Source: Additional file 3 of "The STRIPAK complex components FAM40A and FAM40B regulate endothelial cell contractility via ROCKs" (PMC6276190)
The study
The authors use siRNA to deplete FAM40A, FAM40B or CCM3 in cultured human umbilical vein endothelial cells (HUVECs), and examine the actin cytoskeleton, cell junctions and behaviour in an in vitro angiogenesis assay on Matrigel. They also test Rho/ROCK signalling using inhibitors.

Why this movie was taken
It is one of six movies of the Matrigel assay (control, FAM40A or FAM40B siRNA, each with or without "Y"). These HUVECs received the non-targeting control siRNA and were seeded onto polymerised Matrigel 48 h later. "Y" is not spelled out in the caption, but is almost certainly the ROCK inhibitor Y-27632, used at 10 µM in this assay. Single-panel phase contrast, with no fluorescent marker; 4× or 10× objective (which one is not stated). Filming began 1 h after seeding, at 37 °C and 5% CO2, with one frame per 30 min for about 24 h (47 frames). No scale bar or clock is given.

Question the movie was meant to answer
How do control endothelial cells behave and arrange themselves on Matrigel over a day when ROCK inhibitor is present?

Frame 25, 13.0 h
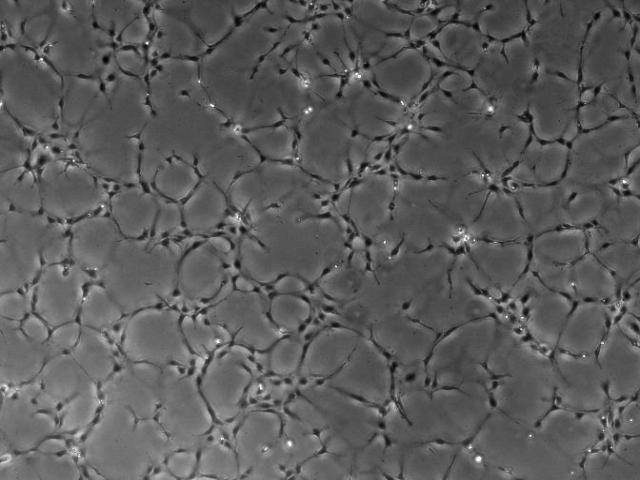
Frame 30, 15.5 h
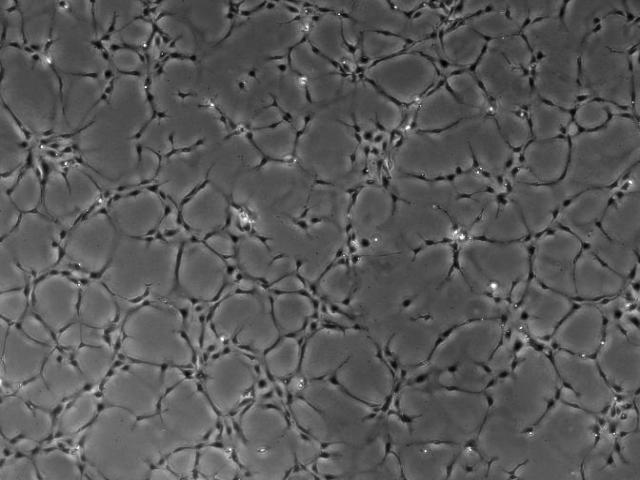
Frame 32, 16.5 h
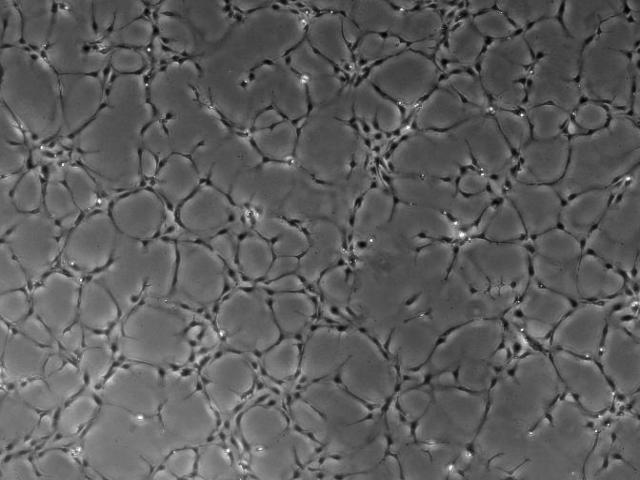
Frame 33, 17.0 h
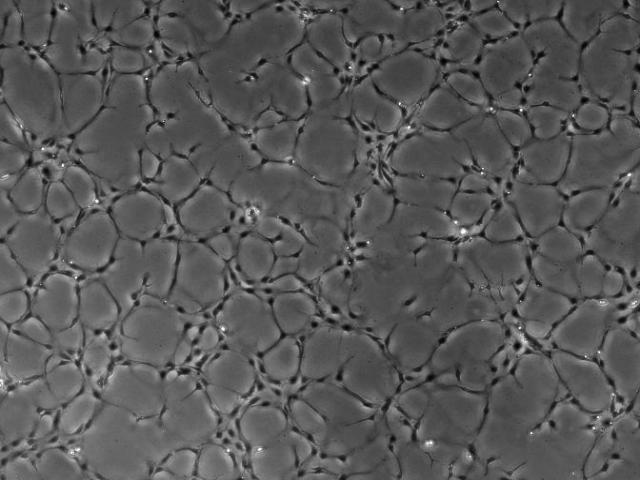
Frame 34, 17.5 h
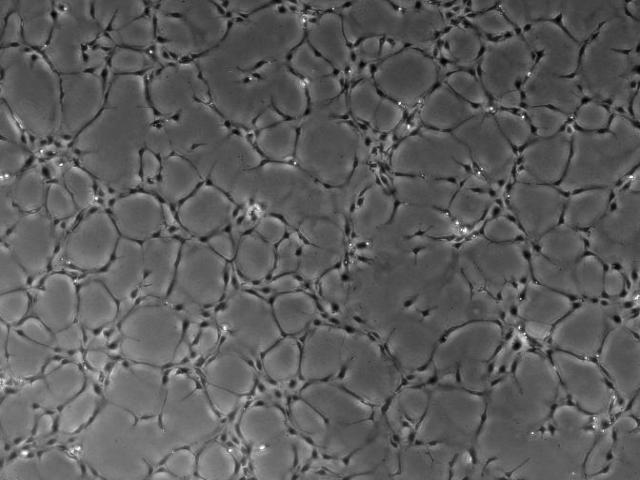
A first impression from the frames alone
Meshes seem to converge on a preferred size: broad spaces are split while small ones persist. Seen: from 13 h onward, cells bridge open or broad spaces and divide them, while several small rings survive and become rounder. By 24 h most spaces look similar in size. Established: networks driven by tension usually coarsen, with weak edges lost and spaces merging, and the untreated control movie does this. Inference: under presumed ROCK inhibition, splitting by cell reach may balance merging by link failure. That would set a size tied to how far one or two stretched cells can span, so the inhibitor would change the regulated mesh size and not only slow the same process. The notes record single splits and a stable count, but not this possible dependence on size.

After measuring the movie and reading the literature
Mesh sizes even out without a clear target
In one movie of control endothelial cells, probably treated with a ROCK inhibitor, network spaces become more alike from 13 h to about 19 h as large, mostly ragged gaps are bridged, but many of the smallest rings vanish, the untreated network shows the same size-dependence, and the final spread is no tighter than a random tiling.

The test that would decide the proposed mechanism, single-cell span against mesh diameter, was not run, and each condition is one field. What follows judges the pattern, not the cause.

The reader proposed that, with ROCK presumably inhibited, meshes converge on a preferred size because broad spaces split and small ones persist. Part of the description holds. From frame 25 to 46 interior spaces rise from 65 to about 90 and become more alike (SD of log area 0.72 to 0.60), with a flat median. Narrowing ends near frame 37. Large spaces split more: about 35 of 58 three-hour observations above 6000 px and 31 of 96 at 3500-6000 px, against few below. These windows overlap, so they are not independent events.

'Small ones persist' is only half right. About 62 of 126 observations at 400-800 px and 61 of 279 at 800-1400 px close within 3 h, figures inflated by flicker; rings above 1400 px mostly last.

Shape matters as well as size. Compact spaces split in 5 of 515 observations, but most are small; at matched size it is about 1 of 21, and none above 6000 px existed to test. In the untreated control, compact spaces above 6000 px do split (about 8 of 28). Solidity and area each predict splitting. I infer that many splits here finish gaps that had not yet closed, without excluding true subdivision.

Three results speak against a ROCK-tuned target size. The untreated control also splits its large spaces preferentially and narrows from 1.02 to 0.66 before broadening mildly. siFAM40B+Y narrows late but siFAM40A+Y does not. Random-point Voronoi tilings through the same filter are slightly narrower than the final network (0.51 against 0.60). Three speak for it, or for some Y effect: area predicts splitting beyond solidity, split fractions above 3500 px are higher with Y (about 66 of 154 against 43 of 246), and over 5 h merging is lower with Y (61 of 845 against 83 of 795) though not over 3 h.

The higher loop count at 24 h is in the source paper's Fig. 7d. Here it appears in main (85-90 against a control peak of 69) but not in the FAM40-depleted Y movies (70-72). Inhibitor-limited hole growth is published for A431 cells (PMC6834294), and the untreated rise and fall of lacunae in PMC12074657.

Late completion with little coarsening is the best account (about 60%); a reach-set size (15%) and pure delay (15%) remain open.

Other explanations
1. Size set by one- or two-cell reach and tuned by ROCK (about 15%). For: strong size-dependence, flat median, plateau, higher split fraction with Y. Against: same rise with size in control; about 1 of 21 compact 3500-6000 px spaces split; width no tighter than random; siFAM40A+Y does not narrow. Its deciding test, cell span against diameter, was not run.

2. Pure delay, Y only slowing the same sequence (about 15%). For: same early narrowing; the movie ends about 5 h after its count levels. Against: peak count about 85-90 against 69 in control, and published 24 h loops about 180% of siControl. But siFAM40A+Y and siFAM40B+Y peak at only 70-72, no higher than control, so the higher count is 1 of 3 Y movies here, though the other two are FAM40-depleted.

3. Other, including field choice and seeding (about 10%). First-frame dark-blob counts are 409-429 in main and 497-515 in control at the loose threshold, 305-347 and 291-297 at the strict one; crude, debris included, but not evidence of denser seeding in main.

4. Segmentation artefact for the main narrowing: unlikely, it survives both versions. For control broadening it matters: refractile walls leaked in the first version (SD log 0.72 to 0.90); corrected 0.66 to 0.79, and some leak may remain.

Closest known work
Nearest: PMC6834294 (opened by keyword). Same: on Matrigel, Y27632 and blebbistatin dose-dependently slow growth of cell-free areas and block large ones; size distributions followed over time. Differs: inhibitor tests in dense A431 carcinoma cells whose holes expand and merge; splitting by bridging was not found in the passages read.

PMC12074657 (opened by keyword). Same: endothelial lacunae on Matrigel rise in number for about 6 h, then fall by merging and by closure of small lacunae; final size is independent of seeding density, and in models depends on communication distance. Differs: no ROCK inhibition and no split rate by area found.

PMC6276190 (source, opened): endpoint loop counts with Y.

PMC6327038 (not opened, abstract opening only): force-mediated matrix reorganisation in network assembly.

Left as new: only the per-space split and closure fractions by area in HUVECs with Y, from one field.

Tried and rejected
- Ridge filter with hysteresis: fooled by phase halos.
- First watershed: leaked at refractile walls in control; bright-bead version used for final comparisons.
- Lag-1 fates: flicker-dominated; later fates need agreement in 2 of 3 neighbouring frames.
- 'Y reduces merging': undecided, not rejected. Over 3 h merged observations are 92 of 1182 with Y and 64 of 1050 in control; over 5 h, 61 of 845 and 83 of 795, which favours less merging with Y.
- 'Splitting balances merging' from 13 h: not before about frame 37, since the count still rises; only about 10 frames remain after that.
- Not run, call budget spent: cell span against mesh diameter, independent event counts, single-cell tracks at bridges.

